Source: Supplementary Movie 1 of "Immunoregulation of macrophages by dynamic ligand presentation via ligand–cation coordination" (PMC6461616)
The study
The authors coat a substrate with gold nanoparticles carrying bisphosphonate, then add Mg2+ and bisphosphonate so that Mg2+-bisphosphonate nanoparticles form on the gold. They test how this changeable surface affects the behaviour of macrophages, in culture and on implants in mice.

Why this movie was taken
It is a live recording of cultured RAW 264.7 mouse macrophages on the substrate bearing Mg2+-bisphosphonate nanoparticles, during treatment with EDTA under gentle mixing. EDTA binds Mg2+ and is used here to take the nanoparticles apart. The cells are stained with calcein AM (green, a dye retained in living cells) and imaged by fluorescence confocal microscopy; the substrate itself is not labelled. Single panel, with a text title laid over the images by the authors. The movie plays for about 10 s, which corresponds to about 10 min of real time. No clock or scale bar is visible in the frames supplied.

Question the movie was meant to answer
What happens, if anything, to the macrophages on this surface during EDTA treatment, and over what time?

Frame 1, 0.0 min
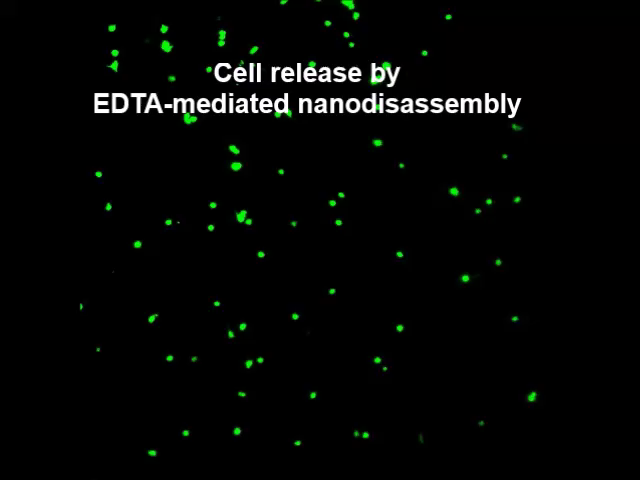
RAW 264.7 macrophages are sitting on a surface whose Mg2+-bisphosphonate nanoparticles are held together by reversible coordination between the metal ion and the phosphonate groups. Macrophages generally grip a substrate through integrins, whose ligand binding requires divalent cations and is strengthened by Mg2+, so a Mg2+-rich surface probably supports their attachment. EDTA will now strip Mg2+ from the particles, testing whether taking them apart releases the cells. It could also remove Mg2+ and Ca2+ from the integrins directly, and this movie alone cannot separate the two routes.

At the start, dozens of macrophages are scattered across the surface, mostly singly with a few pairs and small clumps. Their calcein signal shows active esterases and membranes intact enough to hold the dye, so these cells are alive. Most are compact and round, and only a few are elongated or bear short projections, such as the angular cell near the upper left edge. That suggests limited spreading and perhaps small contact areas, although RAW cells are often rounded anyway, and fine, thin lamellae could be too dim to see here. Adhesion itself is not yet demonstrated: it will show in which cells hold their positions under the gentle mixing. A cell that later vanishes could have detached or lost its dye.

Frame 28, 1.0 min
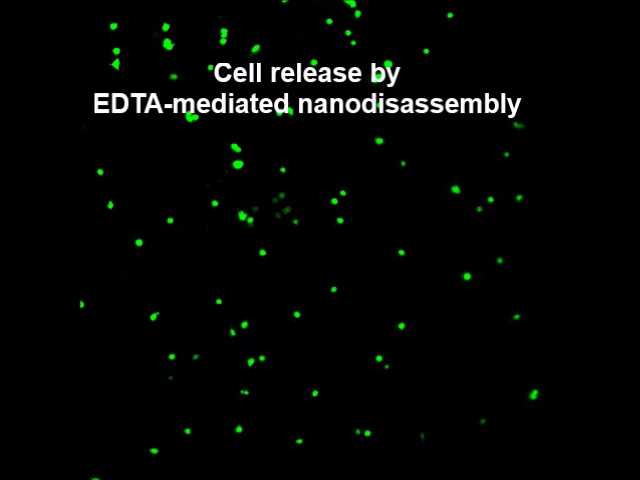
The first macrophages are letting go within a minute of the recording, while most of their neighbours still hold. One round cell leaves its place beneath a neighbour that stays put, and the upper lobe of a nearby clump breaks away from its anchored partners. A small, faint cell near the left edge had already begun drifting. The loosened cells keep some calcein signal as they travel, which favours detachment over dye loss. Their faint, repeated images probably come from blended frames of moving cells, so they should not be counted as extra cells.

They cover several cell diameters in well under a minute, much faster than macrophages crawl, so the mixing fluid is probably carrying them. The remaining cells shift together by a small amount, which is field drift, and their fixed spacing now demonstrates adhesion. Such piecemeal release suggests that EDTA has pushed only the weakest contacts below the strength needed to resist flow, whether by dismantling the particles or by stripping cations from integrins.

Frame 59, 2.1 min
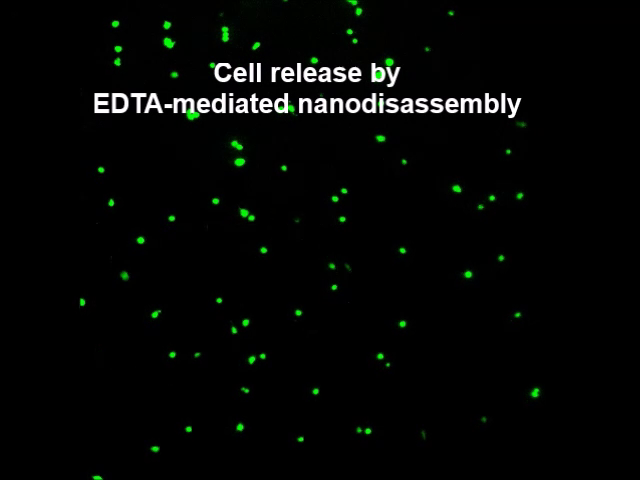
Release now goes in bursts, with loosened macrophages travelling, pausing and travelling again while most neighbours hold. The faint repeats seen earlier resolve into two bright, round cells, confirming that detached cells keep their calcein. They rest until about 1.7 min, then are swept many cell diameters farther. In that same short interval, a round cell near the upper margin disappears and a dim cell arrives among attached cells on the left. This clustering suggests pulses of mixing, though a gap in the recording is possible. The pause probably reflects settling or weak recapture rather than firm re-adhesion.

The angular macrophage at upper left stays put but loses its points and becomes compact, as expected if peripheral contacts fail and actomyosin tension pulls the edge inward before full release. One small central cell dims in place; it may be lifting out of focus or losing dye, so it does not yet count as detached.

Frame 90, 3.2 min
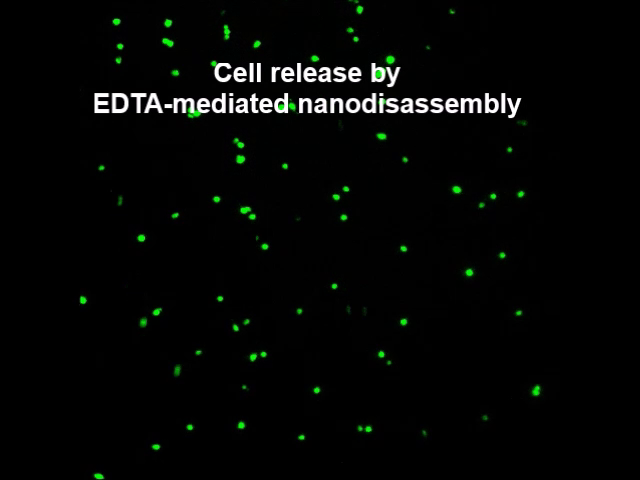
Detachment looks like a two-step process in some macrophages, which loosen in place and are then carried off. The pointed cell on the left holds its site while it shrinks to a smaller, dimmer spot by 2.7 min, and is displaced by 3.0 min. Dimming before departure fits contacts failing and the body lifting or tilting out of the focal plane, although partial dye loss remains possible.

The two macrophages freed near 1 min show a different sequence. They come to rest beside an attached central cell around 2.1 min, creep along together, fade steadily and are almost undetectable by 3.0 min, while the attached neighbour stays bright. Cells already off the surface therefore also fade, probably by rising out of focus, so fading alone does not show whether a cell is still bound.

The dim cell that had arrived on the left brightens and creeps slowly, then is swept several diameters farther around 3.0 min, confirming that it never re-adhered firmly. A previously fixed macrophage lower on the left slips about one diameter by 2.9 min and is carried off in the same pulse, with similarly spaced repeats, as expected if the fluid moves both.

Some clumps become more distinctly lobed, probably as cells round up and their contacts loosen. Most macrophages still hold, so release remains heterogeneous, probably reflecting differences in remaining bond number.

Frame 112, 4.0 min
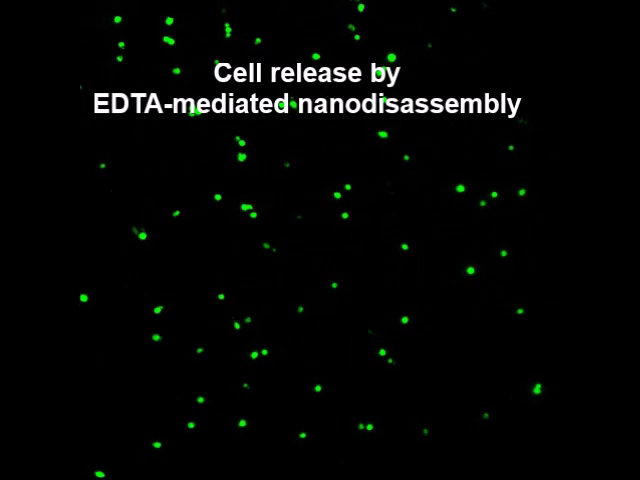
The gentle mixing is swirling the freed macrophages over the surface, while attached neighbours lose their hold only one at a time. The two loosened cells on the lower left follow matching curved paths, swept away, around and partly back by 3.7 min, then creeping slowly. Parallel turns in separate cells point to shared fluid motion, not crawling. A third drifting cell, the one that had been pointed, reaches an attached macrophage on the left, overlaps it at 3.7 min and is still jostling against its edge at 4.0 min. The attached cell is not dislodged, and the restless movement of its visitor argues against a firm new bond.

Two macrophages near the centre, still in place, lose about half or more of their signal between about 3.3 and 3.7 min and stay dim. A small bright body, perhaps a cell fragment, had drifted from the central clump and brushed past one of them just beforehand. Neighbours stay bright, arguging against a field-wide focus change or bleaching; the two cells are probably lifting, though local dye loss is possible. A large round cell on the right has been slipping since about 2 min and now lies half a diameter from its original site, while its neighbours have barely moved, as if held by few remaining contacts. Most cells still resist the flow.

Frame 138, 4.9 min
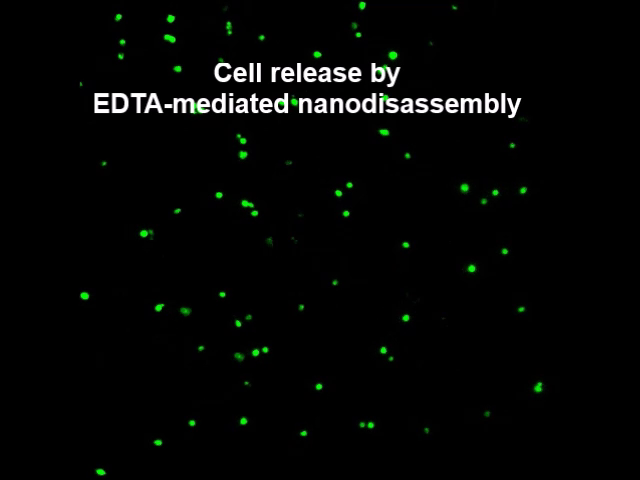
Freed macrophages keep circulating in the mixed fluid, and one of the dimmed central cells now joins them. It still holds its site at 4.3 min, smears and shifts at about 4.5 min, and then rocks from place to place by a fraction of a diameter, so its earlier fading did precede release. The small bright body that had come to rest beside it is swept off to one side in the same pulse. The other dimmed central cell fades further but keeps its place, so fading and release can be well separated in time.

The two lower-left drifters creep until about 4.3 min, are swept along similar arcs around 4.5 min, then slow again beside attached neighbours. Their spacing changes a little, as expected in a swirl with uneven speed. They look dimmer and smeared while moving, mostly from blended frames, yet retain calcein.

The drifting cell on the left lingers against its attached neighbour, is carried off briefly, then settles on the opposite side without displacing it. Repeated contact without lasting capture suggests that cell-cell and cell-surface bonding stay weak, probably because EDTA keeps divalent cations scarce.

The large round cell on the right slides slightly farther without releasing, consistent with a few slipping contacts. Most macrophages still hold, so nearly 5 min of treatment has freed only a minority.

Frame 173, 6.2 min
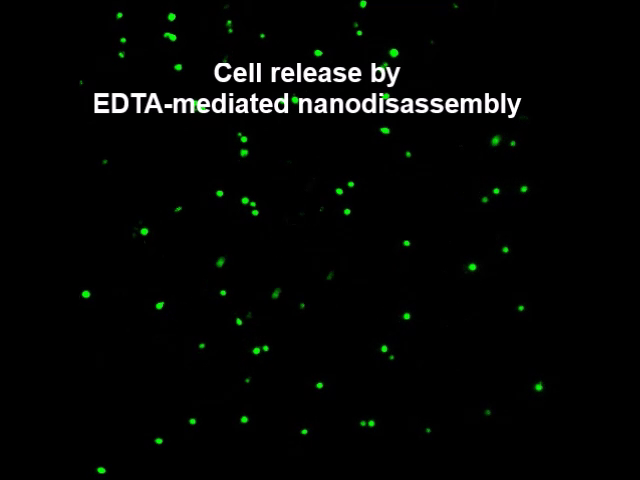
The large round macrophage on the right, which had been slipping for more than three minutes, finally lets go. It holds until about 5.4 min, has left its site by 5.7 min, and travels several diameters up and away while still bright with calcein. This supports the earlier guess that few contacts remained, and shows that slow slipping can precede sudden release.

The same pulse carries it and the two lower-left drifters along nearly parallel paths, although those two had rested beside attached neighbours since about 5.3 min. Far-apart cells moving together again point to fluid flow. The loosened dim central cell is swept off at about 5.6 min. Nearby, a macrophage that had faded to about half its earlier brightness since 4 min holds until 5.9 min, then blurs and shifts by 6.0 to 6.2 min: another case of fading in place before release.

Fading is now widespread but regional. About fifteen of the cells still in place, nearly all in the upper left and centre, have lost a third or more of their early signal and most have also shrunk, while cells on the right and along the bottom have not. Rounding and lifting would produce this, though local dye loss is possible. Most macrophages still hold, so firm adhesions outlast six minutes of recorded treatment.

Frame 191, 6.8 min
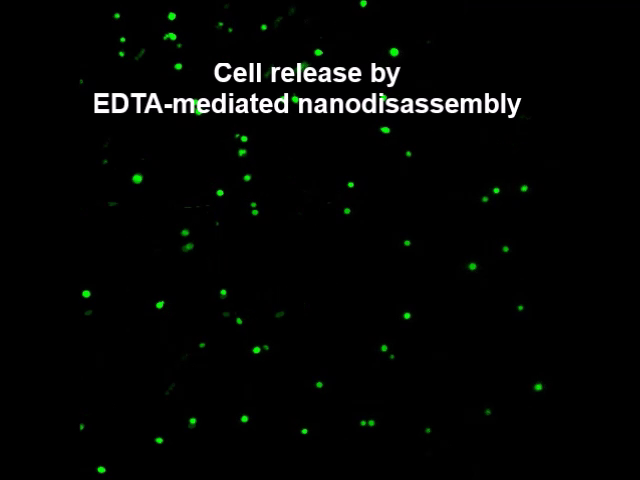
The strongest release so far now comes as a single burst. Until about 6.5 min the drifters, including the central macrophage that had begun to blur, only creep in parallel. By 6.7 min they have left, and so have several cells that were holding. One bright member of a central pair departs while its partner stays, a clump of three loses one bright cell, and the long-held left macrophage that withstood a drifter's contact is gone. On the right, the small neighbour of the passing large cell has also vanished.

Several dim attached cells disappear in the same pulse, which favours loosening over dye loss alone, although bright cells leave too. Blurred or bright cells now dot the left side, so calcein persists in detached cells, but their origins cannot be traced across so fast a move.

Sudden loss after a quiet spell suggests that adhesions had been weakening unseen until a stronger flow pulse broke them. Most macrophages still hold, especially at lower right, reflecting stronger attachment or weaker local flow.

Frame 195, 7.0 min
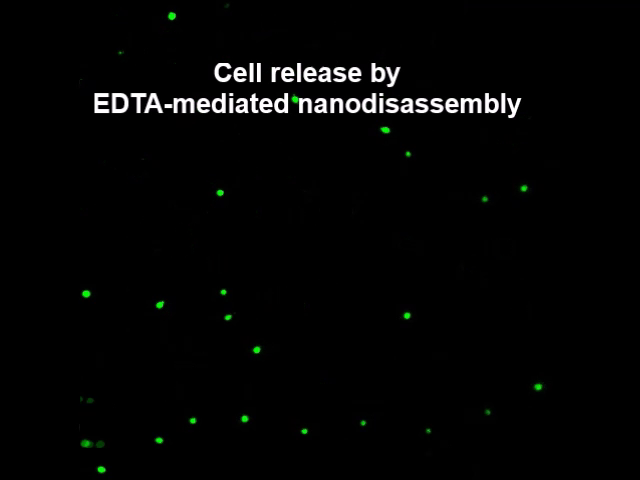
Macrophage release now becomes a mass event: in roughly 0.2 min about two-thirds of the cells go, and only about twenty hold their places. The upper left empties almost completely, including the central column of singles and clumps, and many cells on the right go too. Nearly all survivors keep their positions and brightness, which rules out a focus shift or general dye loss. One exception is the lower cell of a pair at left centre, which appears shifted by more than a diameter while its partner stays, as if only partly torn loose. Only one departing cell is visible, as repeats at the lower left edge. The others leave no path; most were probably swept out of the field or focal plane, but a recording gap or cut is possible.

Such a steep loss fits cation removal having brought many adhesions near failure together, so a stronger mixing pulse broke them. The cells that had visibly faded were the vulnerable ones: all fifteen or so are gone by now, whereas fifteen of about 34 unfaded cells remain. Two lower-right survivors were dim from the start, so a loss of signal, not low signal, marked impending release. Pairs on the right and near the bottom each lose one partner, so strength differs even between neighbours. The lower right proves less resistant than the last note implied, though most of the bottom row holds.

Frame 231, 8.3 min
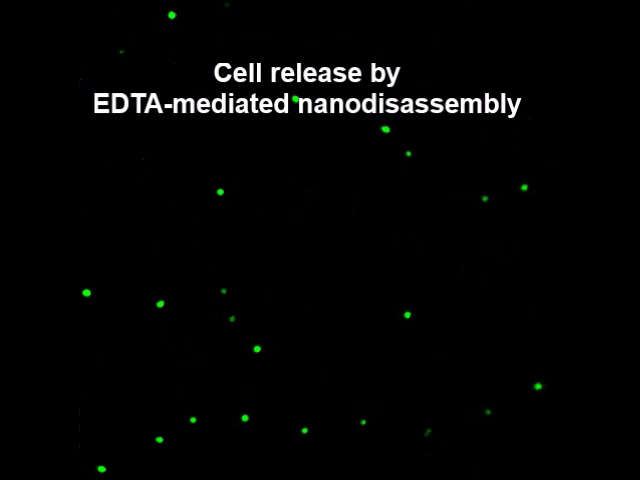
Release has slowed sharply after the mass event: nearly all of the roughly twenty surviving macrophages hold their places for more than a minute. The earlier burst probably cleared the cells already near failure and left those with more or stronger bonds, although gentler mixing after the pulse could also explain the lull.

The faint repeats at the lower left resolve into one bright, round drifter, confirming a cell in transit; it creeps to the field edge and is gone by 8.3 min, while the attached cell just below it stays put.

Near the left centre, the lower cell of a loose pair, displaced in the burst, rocks about a new position: it shifts by half a diameter at 7.5 min, partly returns by 7.8 min, and swings again. Such wobbling suggests a few remaining tethers. At 8.3 min both members of the pair abruptly show about half their signal, after staying bright until 8.1 min. Since each image here blends several moments, an equal, sudden halving fits both cells going together within that image better than gradual lifting, although dye loss remains possible. A faint lower-right cell is smeared along a short track at 8.3 min, which does look like a cell starting to slide.

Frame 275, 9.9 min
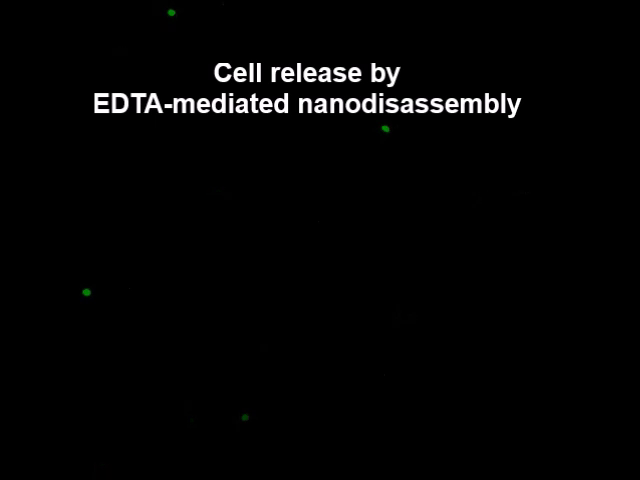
The lull ends and most of the remaining macrophages disappear, in abrupt batches: about twenty fall to twelve by 8.6 min, seven by 8.9 min and four by 9.4 min, after which those four hold to about 9.7 min. The two left-centre cells are gone by 8.4 min, and the smeared lower-right cell is almost gone, supporting its reading as near release. The last note's stronger bonds therefore seem only to have delayed failure, probably as continued Mg2+ chelation used up the remaining contacts. Brightness itself predicts poorly, since the brighter of the right-hand pair vanishes before its dim partner.

Unlike earlier drifters, these cells vanish from fixed sites with no visible path. Widely separated cells go in step: six or more drop together to about a fifth of their signal at 8.4 min, five to about three-quarters at 8.7 min, and three to about a fifth at 9.2 min. Shared fractions like these are expected when each image blends several moments and the cells disappear at one of them, so the faint stage is not lifting. One strong flow pulse could clear such a batch, but so could a recording gap or edit, and dye loss or lysis cannot be excluded here.

At 9.9 min the last four hold position, three at half signal and the lowest at a quarter, so they too are probably in the act of disappearing. Near-complete clearance thus takes about ten minutes.

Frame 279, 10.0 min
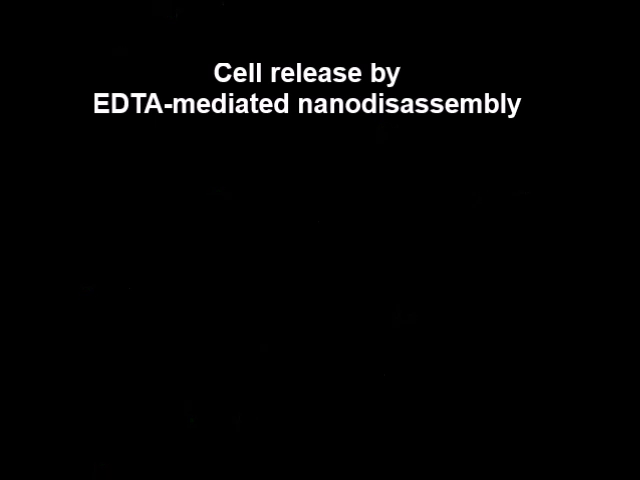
The surface in view is now bare of detectable macrophages: the last four, far apart and still in place at 9.9 min, are all gone by 10.0 min. None leaves a visible path. Their dimming just before fits a blend of moments with and without the cells; the lowest was dimmer than the other three, so it probably disappeared slightly earlier. A last pulse of mixing could have swept them off once their few remaining bonds were weak enough, but an edited jump would look much the same, and dye loss cannot be excluded for these cells.

Over the whole movie, release ran from scattered single cells, through mass loss near 7 min and a lull, to clearance by about ten minutes. Tracked drifters kept calcein, so at least those detached with membranes intact. Most cells, however, vanished in batches without being seen to move. The result fits particle disassembly removing the cells' support, but without an EDTA control on a Mg2+-free surface, direct loss of integrin cations remains an equally open route.

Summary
RAW 264.7 macrophages rest on a surface whose nanoparticles are held together by Mg2+-bisphosphonate coordination. Integrins, which generally need divalent cations to bind ligand, probably provide the grip; in fibroblasts on fibronectin, adding Mg2+ raised attachment strength about sixfold over cation-free buffer (PMC4094514). EDTA can therefore weaken attachment by dismantling the particles, by stripping the integrins, or both, while mixing supplies the detaching force.

At 0.0 min about 75 calcein-retaining, mostly compact cells are present. From about 0.6 min single cells let go and are carried by the fluid, some pausing and moving again, most still holding calcein. Some attached cells round up, dim or slide before leaving, but through 6.2 min most hold. Several cells leave together near 6.7 min, and by 7.0 min about two-thirds of those remaining have gone, leaving about twenty. Few leave before 8.3 min; then numbers fall in steps to twelve at 8.6, seven at 8.9, four at 9.4 and none at 10.0 min. Contacts probably weakened gradually and failed when flow exceeded their remaining strength.

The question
The macrophages leave the surface during EDTA treatment: a minority over the first six minutes, most in a burst between about 6.7 and 7.0 min, and the rest by 10.0 min. The frames at 0.0, 6.2, 7.0 and 10.0 min show this time course clearly. Drifters tracked between 0.6 and 6.2 min show true detachment with dye retained. Most cells lost at 7.0 min and nearly all lost later vanish without a visible path, in synchronous batches, so flow pulses, gaps or edits in the recording, or dye loss remain possible for them.

The movie answers the question only partly. It does not show that nanoparticle disassembly is the cause: the particles are unlabelled, and there is no mixing-only control or EDTA-treated Mg2+-free surface.

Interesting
First, release is bursty, with a lull between 7.0 and 8.3 min. Adhesions may approach failure together and break under flow pulses, leaving a more strongly bound subset. I am confident of the pattern but unsure of the cause, since uneven mixing or a recording gap could produce it. Constant, measured shear in a flow chamber with time stamps would test this.

Second, fading in place preceded release. By 6.2 min fifteen of 49 measurable held cells had lost a third or more of their signal, nearly all at upper left and centre, and all fifteen were gone by 7.0 min, against 19 of the 34 others. Low brightness from the start carried no such risk. The large right-hand cell instead slipped for over three minutes before letting go. Both could reflect progressive contact loss under actomyosin tension. Confidence is moderate for the association, which is confounded by region, and low for tension. Interference reflection or TIRF imaging of contacts, with and without blebbistatin, would test it.

Third, freed cells paused beside attached neighbours without lasting capture, and pairs often lost one partner. Cell-cell bonds may be weak without divalent cations, though few encounters were seen. Restoring Mg2+ or Ca2+ separately and counting recapture would test this, alongside a viability dye.

